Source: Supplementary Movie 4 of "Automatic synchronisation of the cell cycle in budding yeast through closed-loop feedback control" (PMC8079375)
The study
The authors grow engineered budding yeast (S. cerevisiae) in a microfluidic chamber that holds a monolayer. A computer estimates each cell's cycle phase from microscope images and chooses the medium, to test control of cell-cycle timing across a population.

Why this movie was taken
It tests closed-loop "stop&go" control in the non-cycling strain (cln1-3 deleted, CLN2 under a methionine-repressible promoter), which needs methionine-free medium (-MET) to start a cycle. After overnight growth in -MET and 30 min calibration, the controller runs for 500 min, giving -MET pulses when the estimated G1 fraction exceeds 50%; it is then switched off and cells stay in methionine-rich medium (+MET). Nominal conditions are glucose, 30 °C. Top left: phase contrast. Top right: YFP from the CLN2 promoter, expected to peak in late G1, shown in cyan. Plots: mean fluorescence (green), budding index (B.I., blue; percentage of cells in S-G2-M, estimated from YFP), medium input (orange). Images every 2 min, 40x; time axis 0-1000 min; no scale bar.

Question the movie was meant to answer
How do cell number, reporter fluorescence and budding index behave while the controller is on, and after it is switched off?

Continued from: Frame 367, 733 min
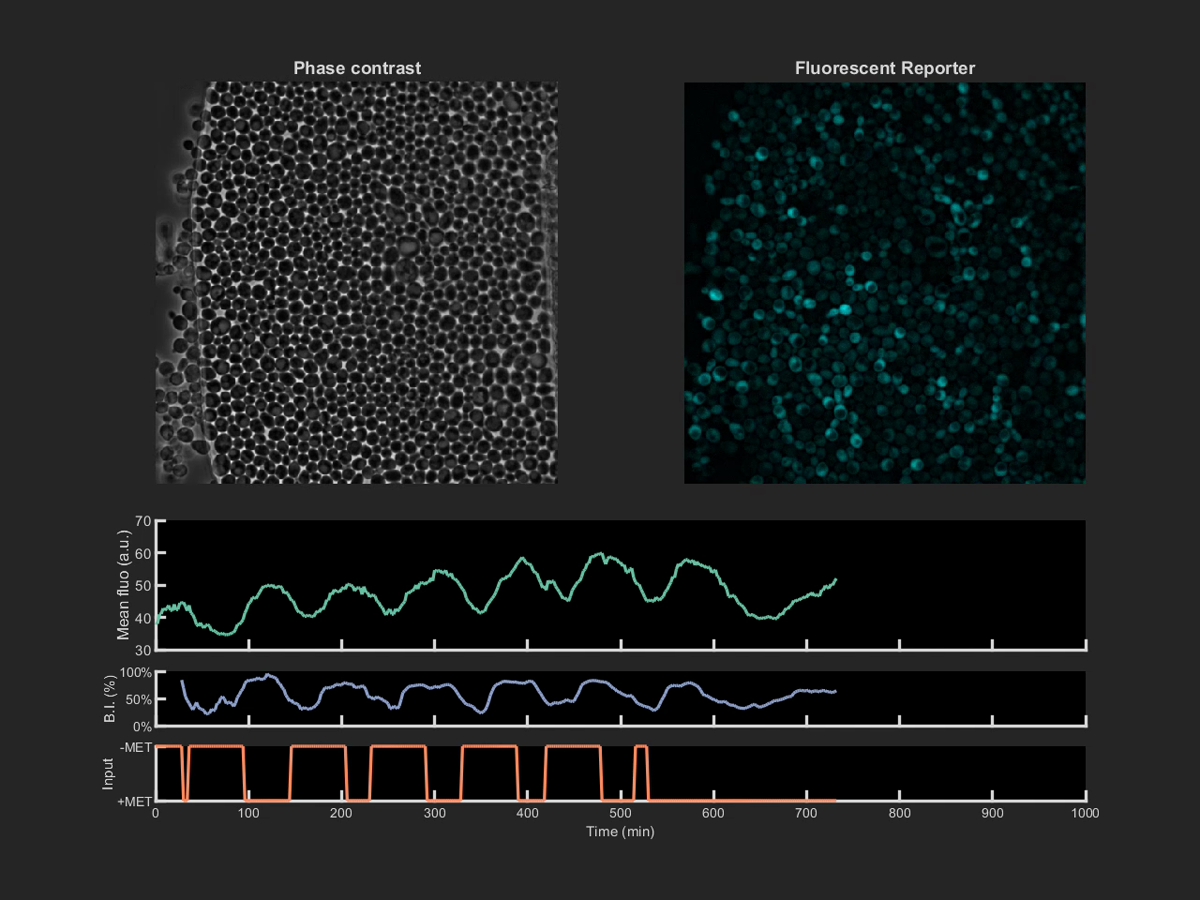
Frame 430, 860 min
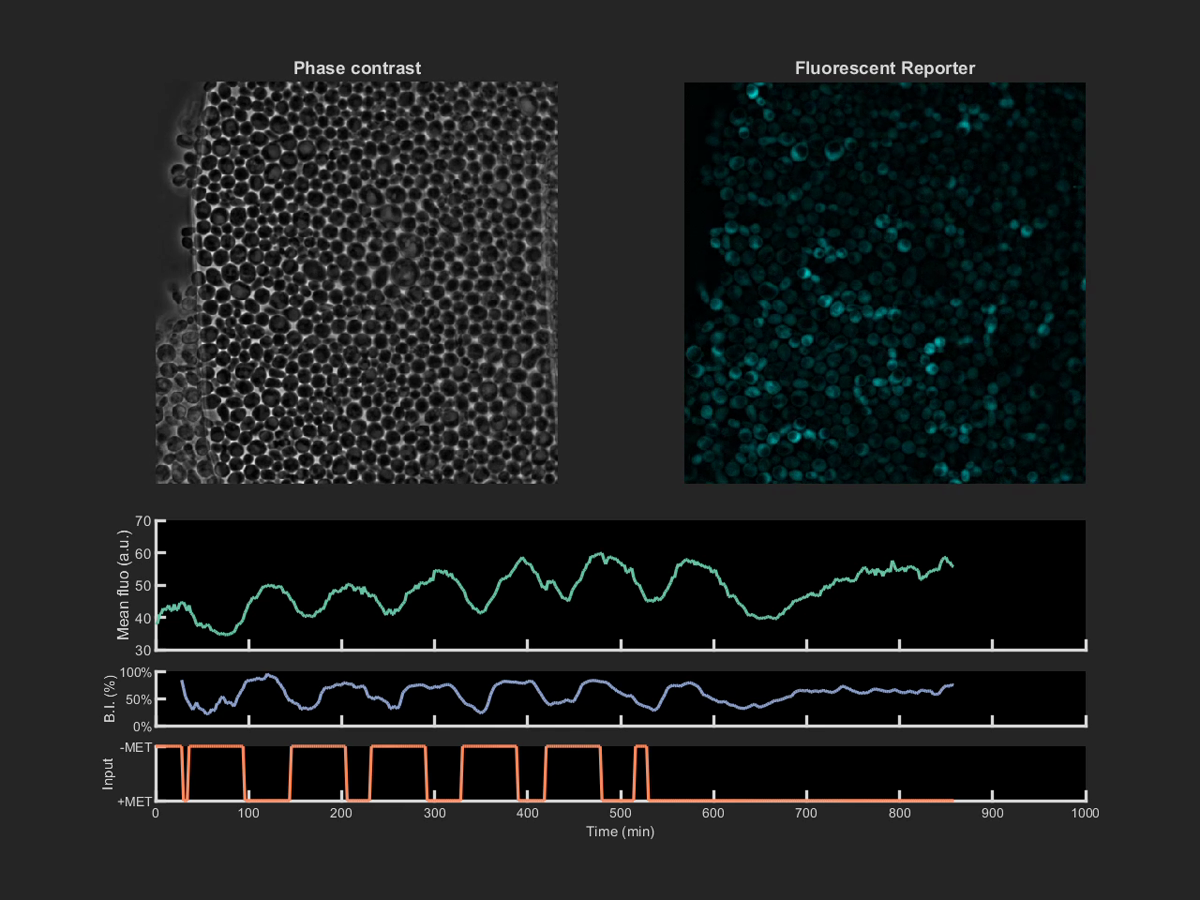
Most cells remain held in G1 and keep enlarging after about 330 min in methionine, more than three of the earlier 90-min rounds. The packed monolayer coarsens further into larger, rounder cells with few clear buds; the typical cell outline now covers about twice its area at 631 min. Their expansion probably drives the sheet's sliding and pushes cells over the chamber edge. Asynchronous cycling could also flatten the population traces, but freely cycling cells of this strain keep a steady size over the same hours in the study's constant -MET movie, so the growing cell size and scarcity of buds favour arrest.

Mean YFP stopped climbing at about 55 near 765 min, then wavered between 52 and 58 without a clear new wave. Reporter production and loss are probably close to balance, with bright cells scattered among dim ones, so SBF activity is uneven rather than shared. More cells confine YFP to a rim or crescent, probably around a swollen vacuole.

The budding index touched 73% near 740 min, stayed between 60% and 70%, then rose to about 76%, without a matching appearance of buds. This strengthens the case that the estimator miscounts large, YFP-positive G1 cells. A few short, bright chains could be cells that escaped arrest.

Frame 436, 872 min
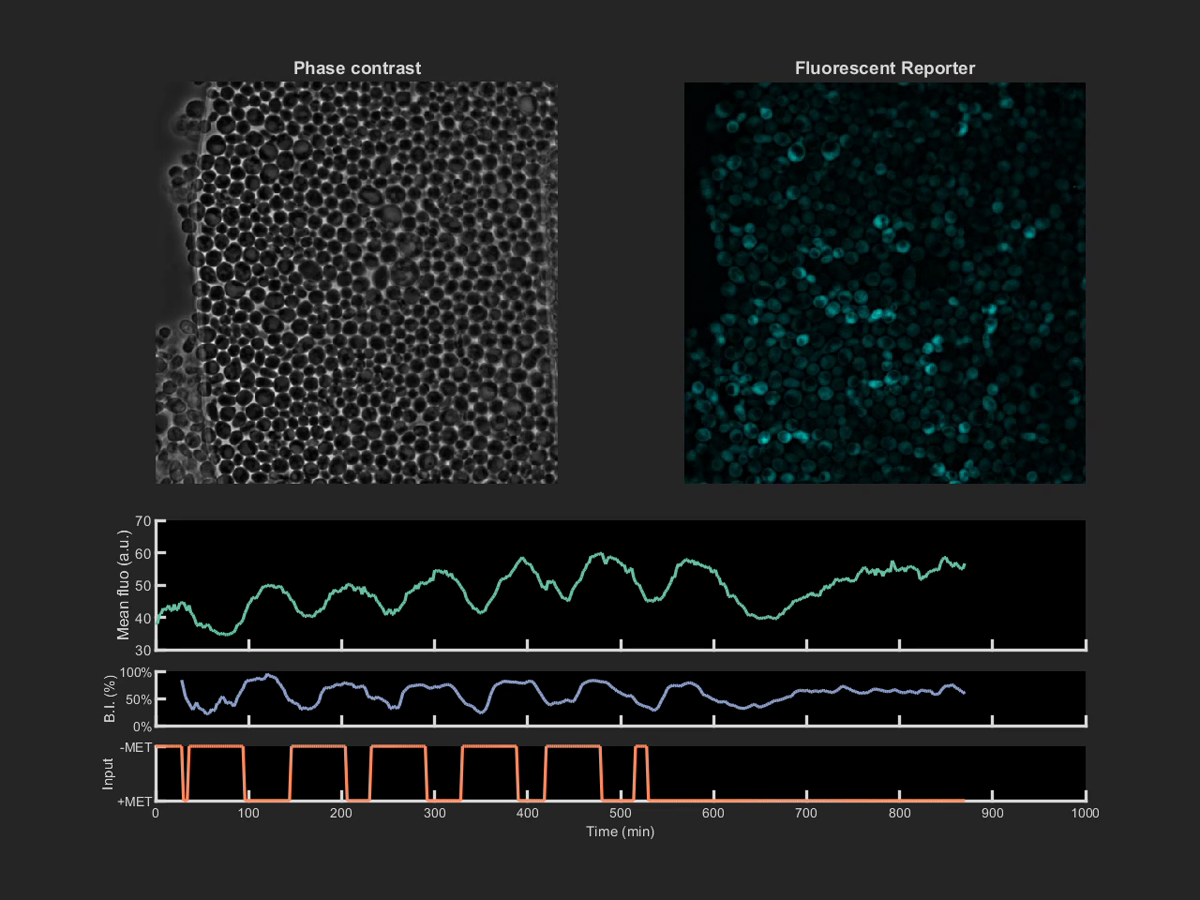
Most cells remain held in G1, about 340 min after methionine returned, with little change in 12 min. The large, round cells stay packed with few clear buds. Mean YFP stays near 56, so reporter production and loss are still roughly balanced across the population.

Balance does not mean uniformity: a large cell in the middle of the sheet brightens gradually and a few in the short chain below it intensify, while a bright cell beside them fades. SBF activity is probably rising and falling independently in individual cells, though small focus shifts in the crowded layer could contribute. The sheet still creeps under growth pressure, and a bright pair at its edge slides out of view.

The budding index drops from about 75% to 61% without a matching wave of separations or fall in mean YFP. Its earlier rise was therefore a brief excursion, probably estimator error rather than a new cohort passing Start, although a few divisions could be hidden.

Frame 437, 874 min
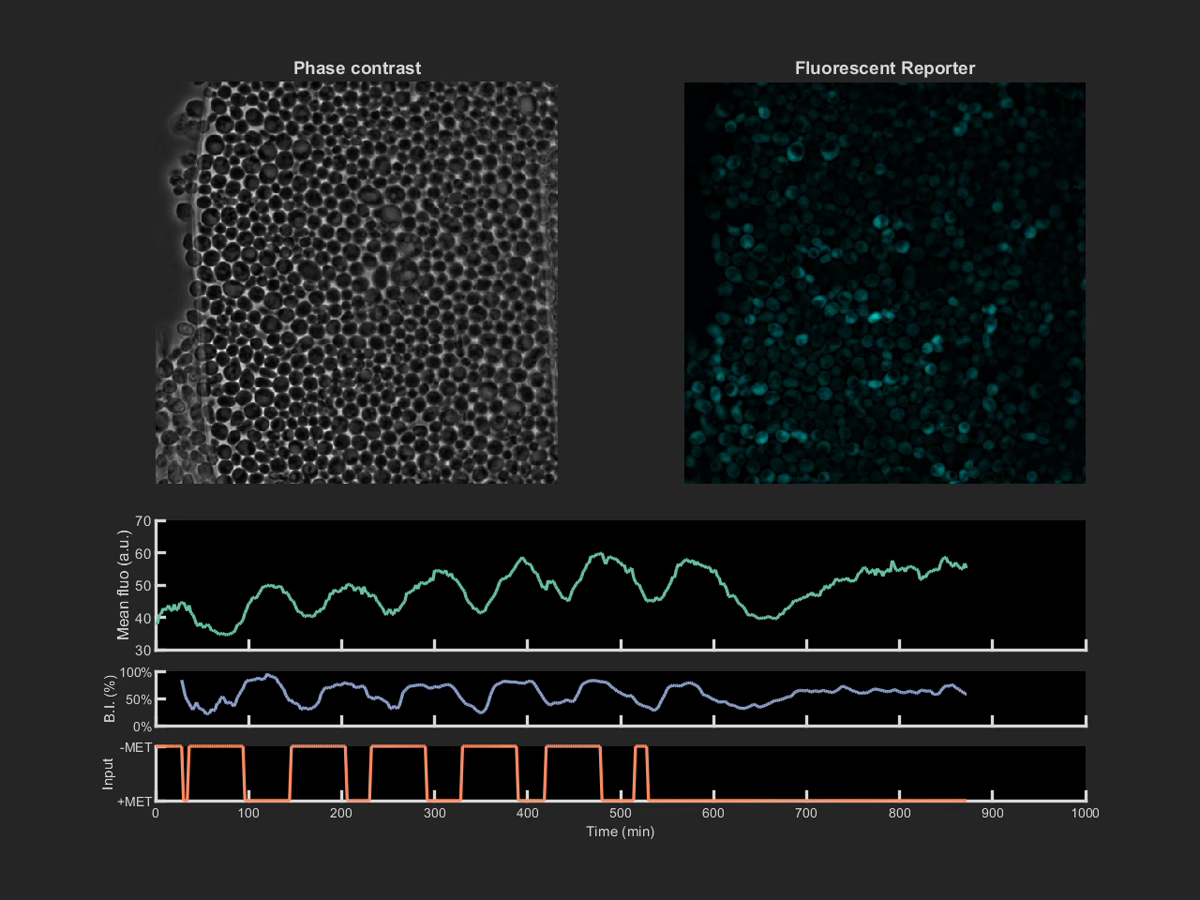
Most cells remain held in G1, and 2 min brings no clear new bud or separation. The same large, round cells stay packed in the sheet, about 344 min after methionine returned, while cells beyond the chamber wall shift slightly, probably under growth pressure or flow.

The broad dimming of YFP is not a shared loss of SBF activity. Nearly all cells fade together and mostly keep their rank, yet the measured mean stays near 56, so the display has probably rescaled to one cell in the short chain that now stands out more strongly. Two minutes is too short for new transcription and YFP maturation to explain that cell's gain, so a small focus shift or overlap with a neighbour is more likely.

The budding index slips a little further, to just under 60%, continuing the fall from its brief peak. With no matching divisions in view, this still fits estimator error better than cells completing their cycles.

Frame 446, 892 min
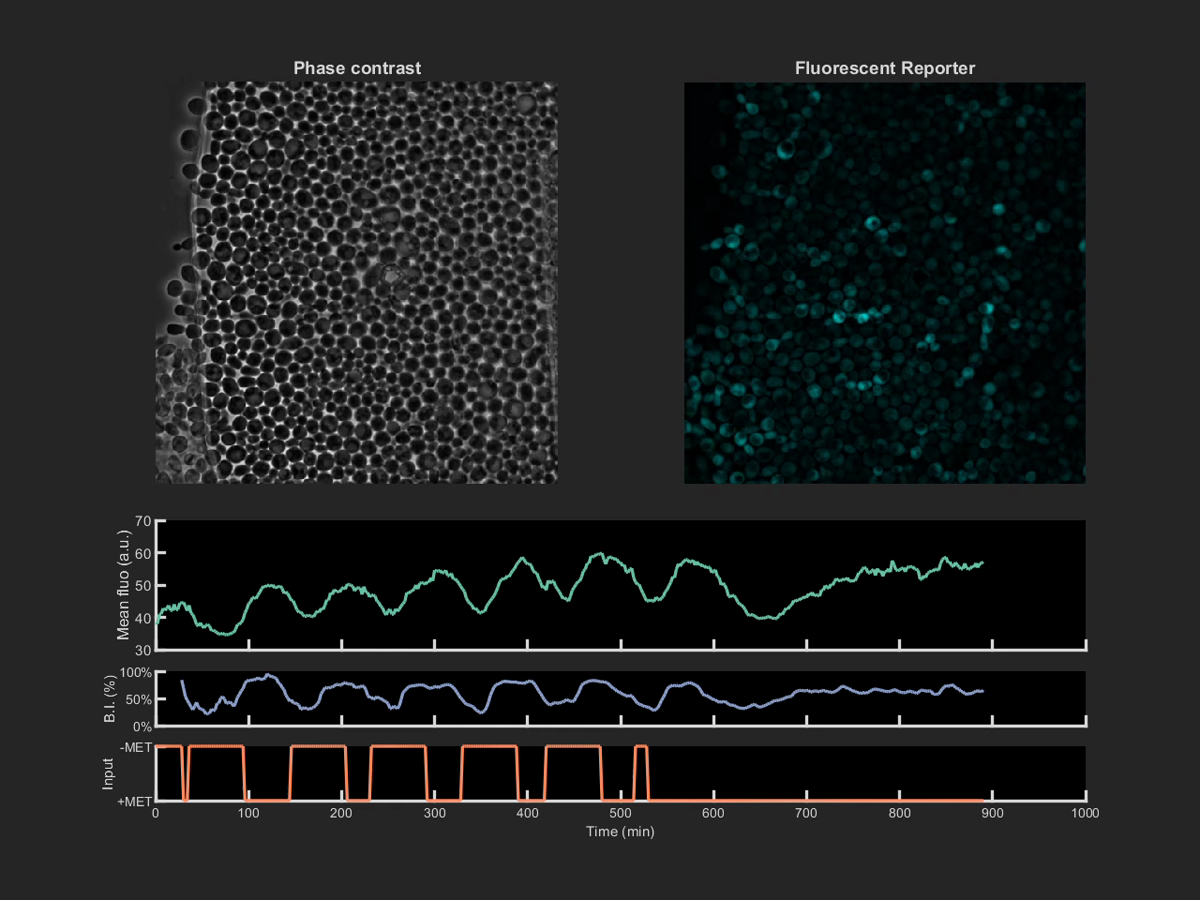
Most cells remain held in G1, now about 360 min, or four earlier rounds, into methionine. Mean YFP edges from 56 to 57 while individual cells move in opposite directions. The short mid-sheet row gains bright members and a vertical chain, on the side away from the edge where cells spill out, intensifies, while one of two large, vacuolated neighbours fades and the other stays bright. Gradual gains over 18 min fit local SBF activation, perhaps in escapers, but without clear new buds slow promoter activation in oversized cells is equally possible. The fading may include focus loss or failing health.

Near the middle of the sheet, one very large, pale, YFP-poor cell with an already granular interior collapses at about 878 min, within a single 2-min step, into a smaller, refractile shell. So sudden a loss of volume suggests that it burst and died; long arrest and oversize are plausible causes, not shown ones. An equally granular, oversized neighbour stays intact. The sheet creeps toward the open side, as expansion would drive, and cells beyond the edge are rearranged.

The budding index recovers from just under 60% to about 65% without a bud wave, again suggesting estimator drift.

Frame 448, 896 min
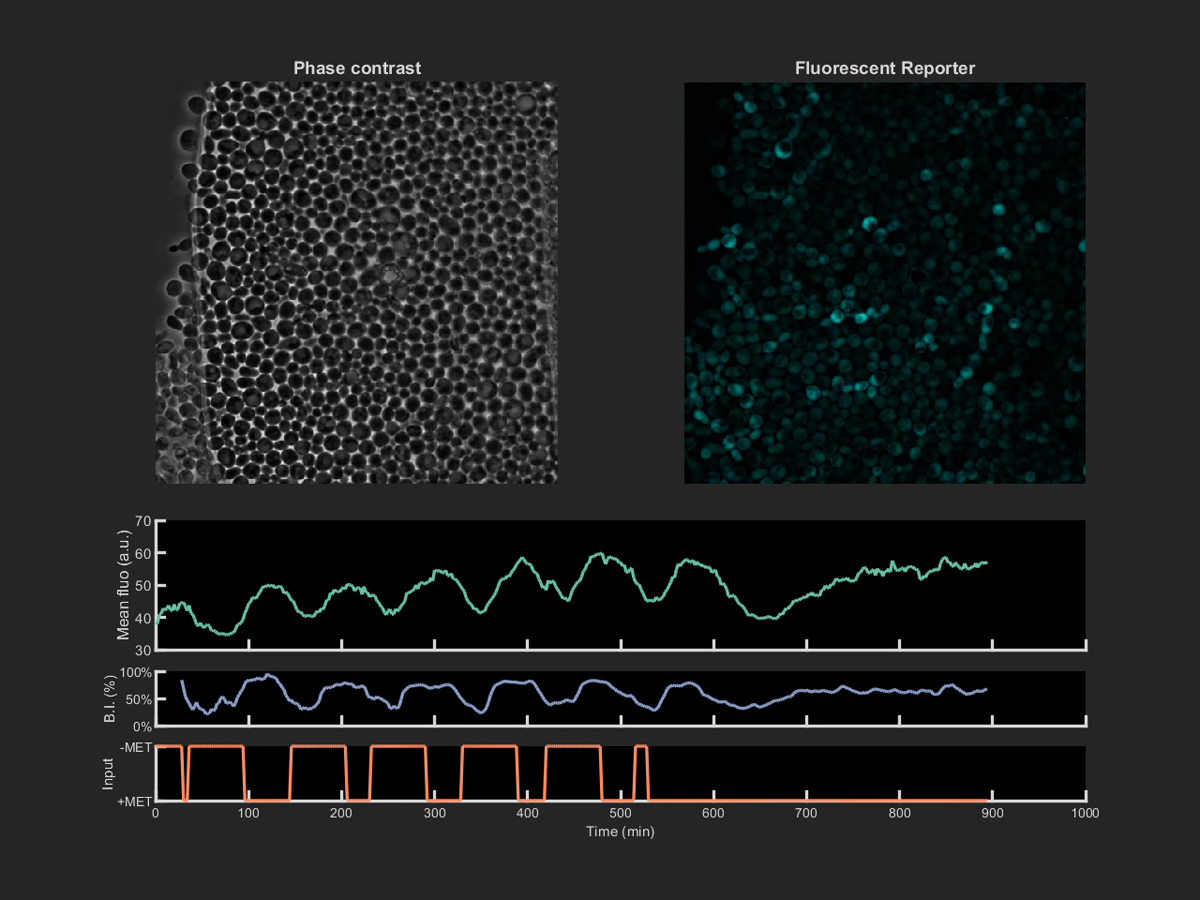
Most cells remain held in G1, and these 4 min bring no clear new bud or separation, about 366 min after methionine returned. The same large, round cells stay packed in the sheet, and the collapsed, probably dead cell near its middle persists as a refractile shell without visible damage to its neighbours.

SBF-driven reporter production and YFP loss remain close to balance, because the mean holds near 57. The short mid-sheet row, the vertical chain on the side away from the spilling edge and the large vacuolated cell keep their places among the brightest. YFP dims briefly in all cells and then returns with the ranking intact, too fast for synthesis or degradation, so this is again a display effect. The persistence of these bright cells suggests slowly changing differences between individuals, but it cannot separate escapers from arrested cells with partial SBF activation.

The budding index edges up to about 67% without a bud wave, consistent with continuing estimator drift.

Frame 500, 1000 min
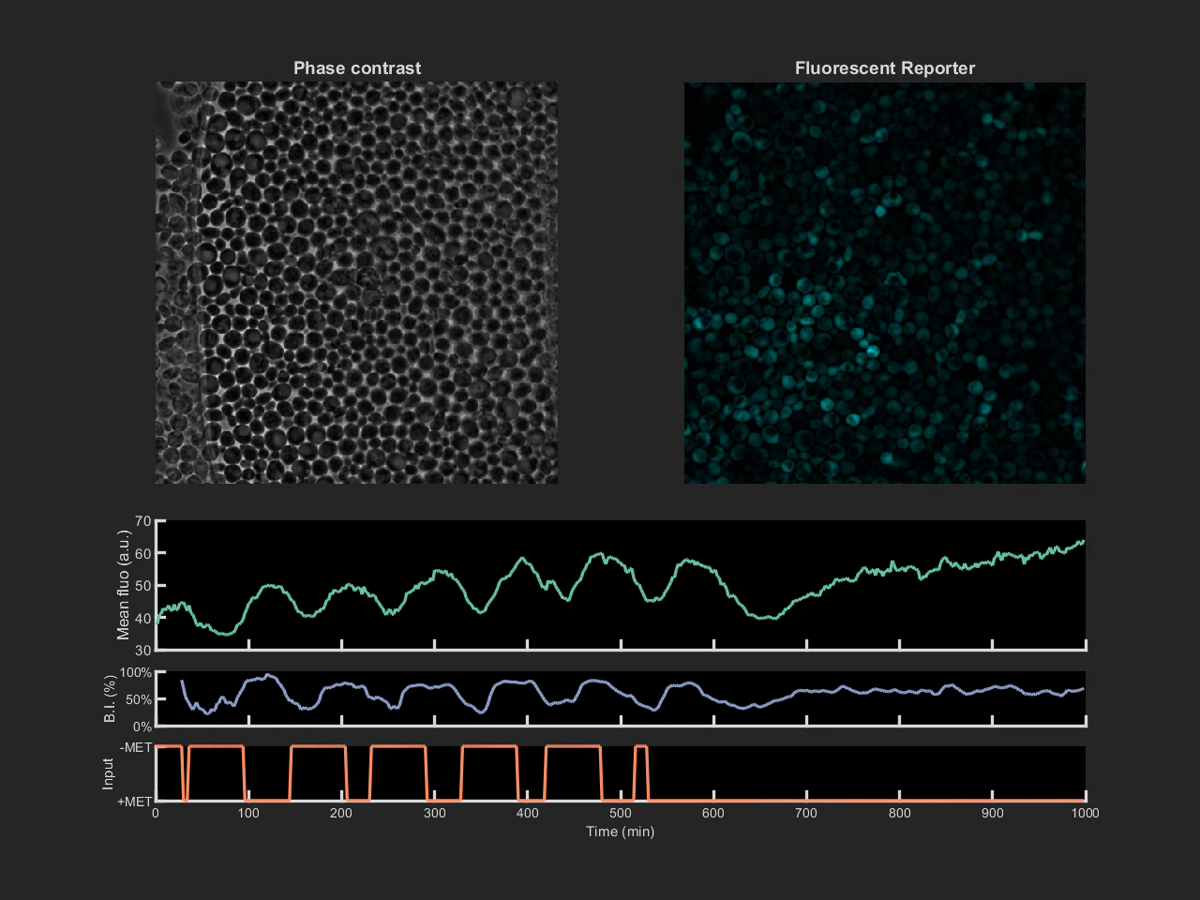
Most cells still seem to be held in G1 after about 470 min in methionine, roughly five earlier rounds, but reporter output keeps creeping up. Mean YFP climbs from 57 to about 63, above every controlled peak, so production has slightly outpaced loss. The rise is gradual and patchy. Large cells toward the open side brighten, often around a dark, probably vacuolar interior, while the vertical chain and vacuolated cell fade. Oversized cells activating the promoter without completing Start remain a plausible cause. But mean YFP also drifts up for hours in the study's constant -MET movie, where cells cycle and keep their size, so crowding or the measurement itself could contribute; thicker cells and uneven focus may add to it.

The budding index wavers between about 59% and 74% without a visible bud wave. Cells now pack the space beyond the chamber edge, probably pushed out by growth. The typical cell is no larger than it was near 930 min, so growth has probably slowed. Smaller cells persist in the sheet, so some leaky divisions remain possible, and crowding prevents a reliable count.

Overall, the pulses drove shared waves of budding and YFP while the population multiplied. Once they stopped, one last wave finished and the common rhythm disappeared.

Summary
In this strain, Start depends on Cln2 made only without methionine. Cln2 with Cdk1 should inactivate Whi5 and free SBF, which drives budding and the CLN2-promoter YFP. Cells past Start finish their cycle without new Cln2; the rest wait in G1 and keep growing. The movie opened with sparse, out-of-step clusters. From about 30 min, feedback pulses, mostly about 60 min long, drove shared rounds of SBF activity about 90 min apart, with YFP peaks near 120, 207, 305, 393 and 480 min. Buds appeared in waves and grew on after methionine returned, many of them elongated, and clusters multiplied and merged into one sheet. A last pulse, about 515-530 min, was cut short when control ended, yet a sixth wave peaked near 570 min. YFP then fell to 40 by about 650 min. Afterwards most cells became large, round and largely budless, probably held in G1: typical cell area about doubled between 630 and 860 min. YFP climbed patchily to 63 by 1000 min, and one oversized cell collapsed at about 878 min.

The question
The movie answers partly. During control, cell number rose from scattered clusters (0 min) to a sheet of hundreds (475 min). YFP and budding index oscillated together, the index between roughly 25-40% and 75-95%; buds at 186 and 313 min support real waves. After switch-off, one residual wave finished and the shared rhythm stopped (860, 1000 min). YFP fell, then drifted up; the index dipped to about 33%, then stayed mostly at 59-77%. Few buds match that late index, so the YFP-based estimate probably overcounts S-G2-M cells. Final cell number is unclear, because growth, crowding and cells leaving the field prevent counting, but cells per unit area fell by about half after 630 min as cells enlarged. This movie has no unpulsed control. In Supplementary Movie 1, the same strain kept in -MET shows no oscillation, an index flat at about 60-70% and constant cell size. The pulses therefore made the rhythm, and it is the enlargement, not the late index, that points to arrest.

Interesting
First, a pulse of about 15 min preceded a wave almost as large as those after 60-min pulses. Commitment needs only brief Cln2 synthesis: in other work on the same design, 20 min released every cell (PMC2797597), and roughly 20-min pulses drive full waves in Supplementary Movie 3. I am fairly confident, though slow medium exchange could lengthen the effective pulse. Test: shorten the controller's pulse and ask whether synchrony holds, tracking Whi5 exit from the nucleus in single cells.

Second, YFP rose for about 350 min in methionine as cells enlarged. Oversized cells may activate SBF without completing Start, through Whi5 dilution or Bck2; CLN2 leak or thicker cells are alternatives. YFP also drifts upward, from about 34 to 59, in the cycling cells of Supplementary Movie 1, so crowding or measurement drift may explain part of it. The rise is clear, its cause uncertain. Test: delete BCK2, vary WHI5 dose, and compare with a constitutive reporter plus nuclear and bud-neck markers.

Third, one isolated dim group budded with the first wave (about 100 min), then only enlarged through the second and third while other clusters multiplied, and budded again with the fourth (about 359 min). It may be a lineage that often misses a pulse, perhaps with low Cln2 expression or poor health; one group makes this tentative. Test: track many lineages and measure Cln2, growth and Start timing.

